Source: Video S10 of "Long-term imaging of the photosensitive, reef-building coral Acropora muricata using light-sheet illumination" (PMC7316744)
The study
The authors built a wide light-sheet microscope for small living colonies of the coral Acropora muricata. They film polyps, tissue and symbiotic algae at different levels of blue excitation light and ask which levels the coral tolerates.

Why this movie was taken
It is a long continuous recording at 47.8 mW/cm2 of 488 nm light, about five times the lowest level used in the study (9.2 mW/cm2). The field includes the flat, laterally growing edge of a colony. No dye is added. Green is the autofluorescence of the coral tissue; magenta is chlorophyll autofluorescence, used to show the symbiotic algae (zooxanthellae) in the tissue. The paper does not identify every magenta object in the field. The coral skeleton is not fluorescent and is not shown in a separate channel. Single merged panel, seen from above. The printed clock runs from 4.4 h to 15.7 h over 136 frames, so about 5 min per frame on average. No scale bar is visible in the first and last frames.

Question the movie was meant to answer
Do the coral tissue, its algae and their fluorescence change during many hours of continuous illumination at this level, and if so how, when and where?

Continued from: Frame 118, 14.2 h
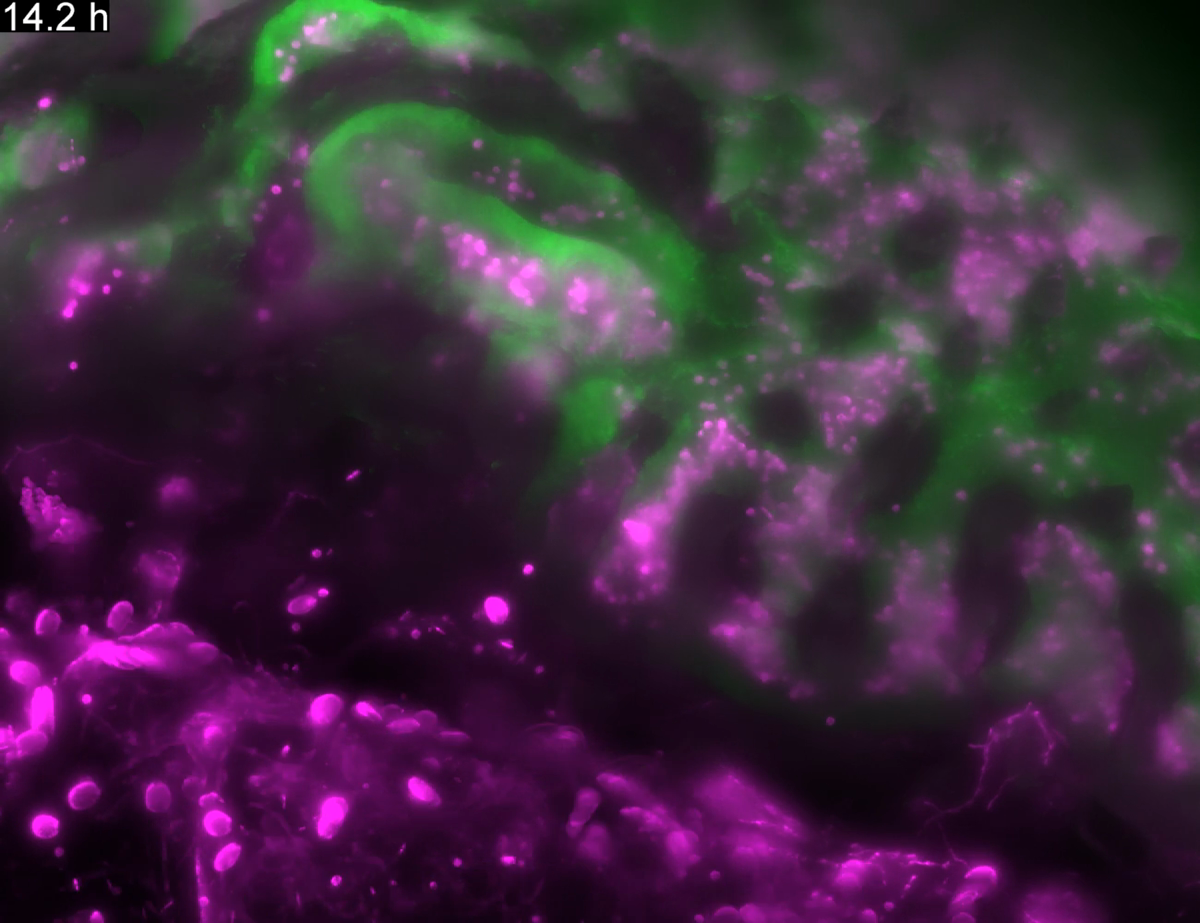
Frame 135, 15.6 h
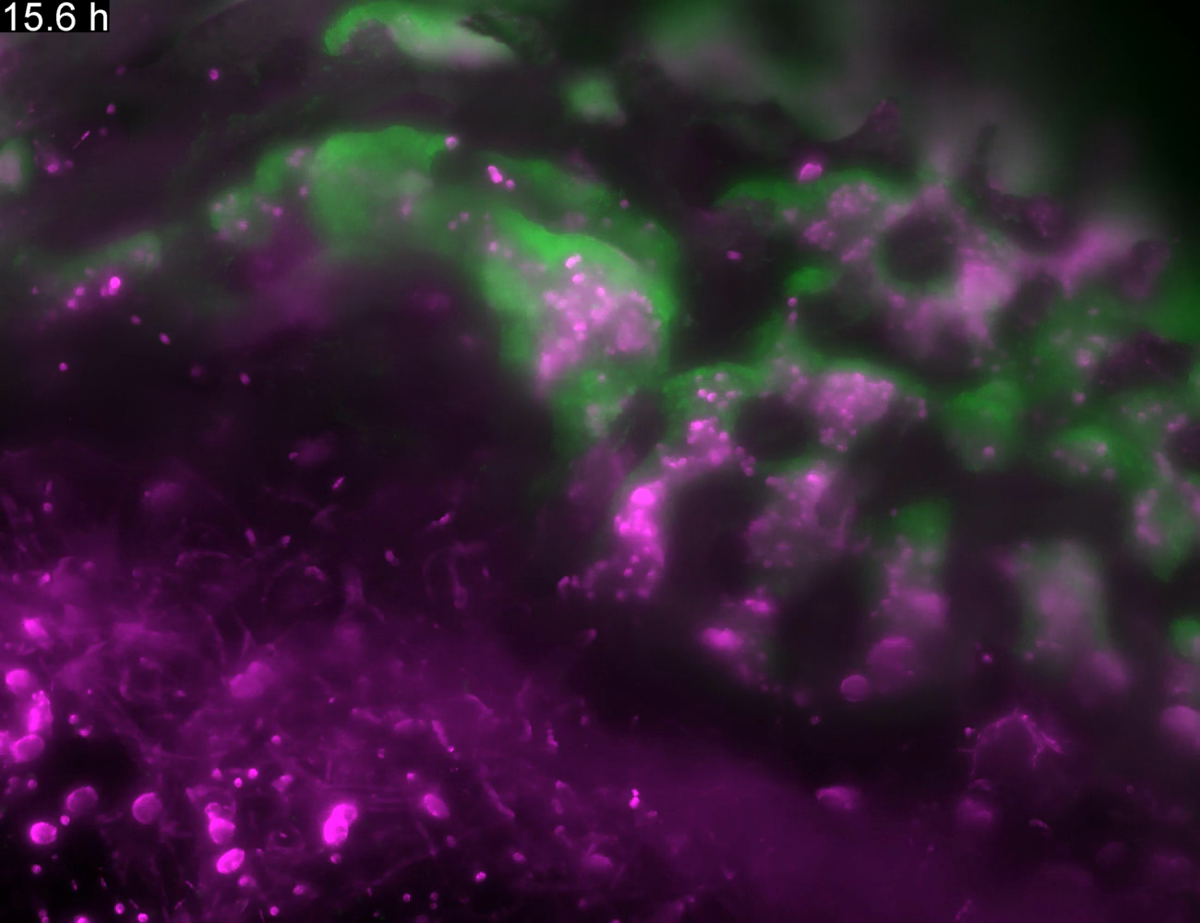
The coral sheet is now coming apart. Gaps grow about twice as fast as in the previous hour, from about 15% of the sheet at 14.2 h to 22% at 14.9 h and 30% at 15.6 h, with no single sudden break; tissue linking the inland clusters thins and the gap beside the polyp runs on into the sheet. By 15.6 h only sharp-edged islands and narrow bridges remain, including a ring of tissue around one round gap. The polyp's smooth loop shortens and breaks into patches, and the adjoining tissue band shrinks to a remnant. Tearing and tissue loss now explain this better than contraction and sinking alone, although no fragment is seen detaching.

Surviving islands still hold chlorophyll-bearing zooxanthellae, so algae are disappearing at least partly with host tissue. Yet near the margin only about 30 separate algae can be resolved, against about 100 at 7.4 h, and those left are dimmer and blurrier, so fading beforehand cannot be excluded. Prolonged light is a plausible cause, but this field has no dark control.

From 14.8 h, oval chlorophyll-bearing bodies also appear along the broken inland edge; they may be motile protists drawn to damaged tissue, or drifting algae. Outside, a haze of fine, shifting filaments spreads toward the colony, perhaps gliding cyanobacteria. By 15.1 h the long-stationary oval body can no longer be seen in the gap; it has left or is hidden by the haze.

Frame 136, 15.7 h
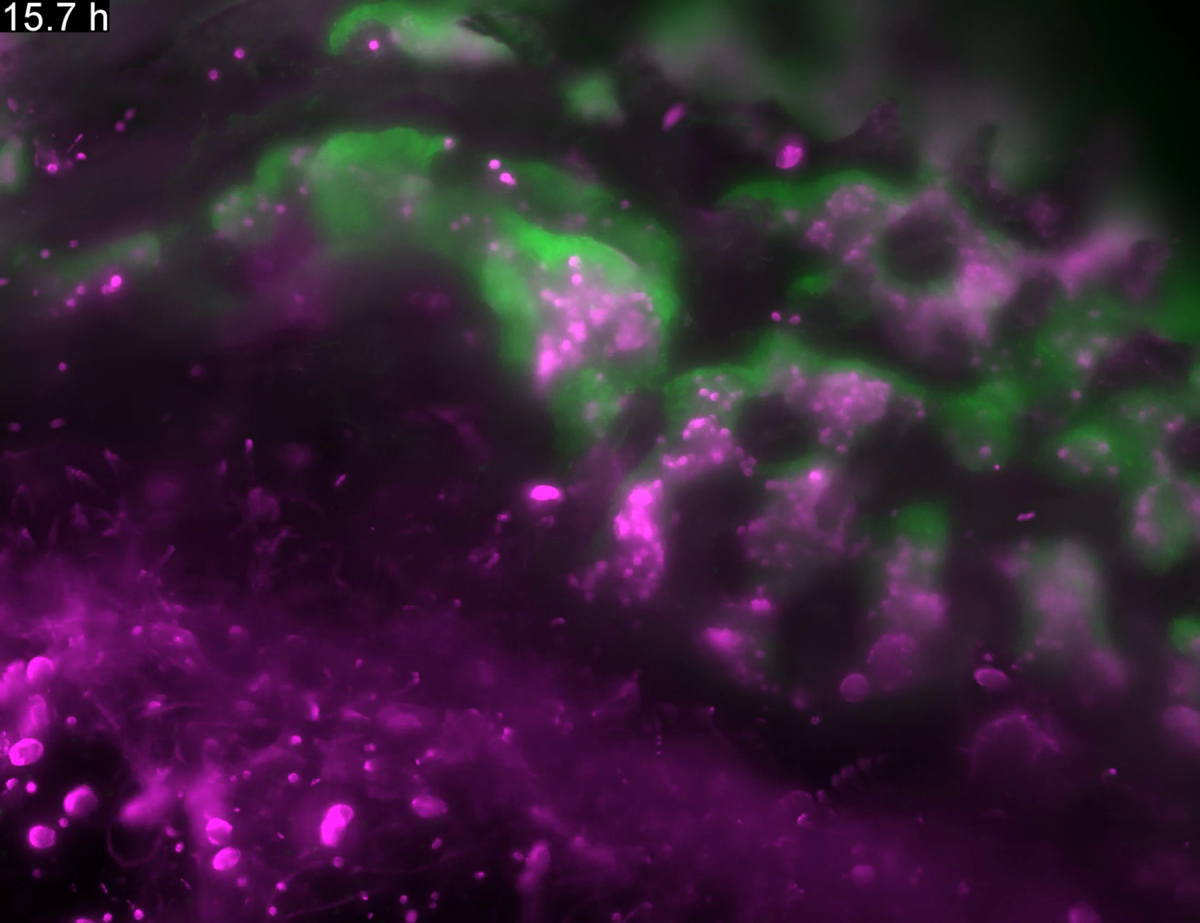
The remaining coral tissue still hardly moves, as has been true for hours. The polyp's folds, the ring of tissue and the islands near the margin keep almost the same outlines across this last interval of several minutes, long enough for a full lobe swing early in the recording. The polyp's movement between time points is about a quarter of its early level and has stayed low since about 12 h, so it has probably lost muscle activity or the tissue needed to move, although stillness alone cannot show that it is dead. One small tissue-fluorescent bridge beside the ring shrinks, so slow loss may continue. Zooxanthellae in the islands keep a chlorophyll signal and their positions, so tissue breakdown still precedes any complete bleaching.

The surrounding microbes stay active: filaments outside rearrange, a bright oval body appears beside the marginal algal column, and another shifts along the broken inland edge, by swimming or drift.

Over the recording, reversible movement gave way to retraction from about 9 h, to opening gaps in the sheet from about 12 h, and to islands by 15.6 h. Light damage is plausible, but microbial attack or other stress could contribute.

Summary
The coral is a thin animal sheet linking polyps over skeleton, with zooxanthellae housed in its cells to supply sugars from photosynthesis. From 4.4 to about 9 h the polyp repeatedly folded and refilled its lobes, probably tentacles, within minutes, probably by muscle acting on gut fluid, while algal clusters in the surrounding sheet kept their places. From 8.9 h the marginal tissue drew back and piled up its algae without recovering, and between 9.4 and 9.9 h the sheet farther in slid toward the margin by two to three algal diameters. By 9.7 h the polyp held a contracted posture, which tightened through 11.9 h. A seam outside the polyp's wall became a wide trough from about 12.2 h, and gaps in the sheet grew steadily, from about 3% of its area at 11.9 h to 15% at 14.2 h and 30% at 15.6 h, when only islands and bridges remained. They still held chlorophyll-bearing zooxanthellae. The polyp had hardly moved since about 12 h. Outside, other chlorophyll-bearing bodies kept relocating, and a filamentous haze spread toward the colony late on.

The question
The movie answers partly. It clearly shows change: the tissue is nearly continuous at 4.4, 6.7 and 8.4 h, contracted and grooved at 11.9 h, and fragmented at 15.7 h. Retraction becomes obvious at the margin near 9 h, then involves the polyp and inland sheet. Fluorescence is harder to read. Host and chlorophyll signals both about double by 7.4 h and then decline, but algae outside the colony brighten too, so the rise is probably an imaging effect. Locally, host fluorescence strengthens where folds stack and disappears with the tissue. Near the margin, algae that can be told apart fall from about 100 at 7.4 h to 30, and those left are dimmer and blurrier, so loss with host tissue is clear but earlier fading is not excluded. Detachment and expulsion were not seen.

The movie alone cannot show that light caused this: it begins at 4.4 h and leaves microbes, handling and water conditions possible. In the companion movie at 9.2 mW/cm2, another polyp stays extended for 6 h and its sheet neither slides nor opens. That supports a role for light, but it is a different field and stops before the 9 h at which damage becomes obvious here.

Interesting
1. The connecting tissue contracts, stretches and parts around a withdrawn polyp while algae are still inside. In salt-stressed *Pocillopora*, polyp retraction is likewise followed by stretching, thinning and severing of the connecting tissue before polyps leave; strong light instead stripped that coral of its algae within 8 h (PMC4785229). I am fairly confident that tissue breaks before algae are gone, but not of the mechanism. Cell-death and oxidative-stress dyes with PAM fluorometry, at several light levels and in darkness, would test whether host cells die before algal photosystems fail.

2. The polyp changes from quick, sometimes alternating lobe movements to a sustained contraction about two and a half hours before gaps spread through the sheet. Loss of relaxation could be an early warning of stress. The switch is clear, but its predictive value is a guess from one polyp. Faster imaging of many polyps, with the light turned off at the switch, would test whether it is reversible.

3. Filaments and oval bodies appear near the coral as it breaks up. They could attack tissue, exploit damage or arrive by chance. Confidence is low. Sequencing, higher-resolution imaging and antibiotic-treated or cleaned colonies would help separate these.

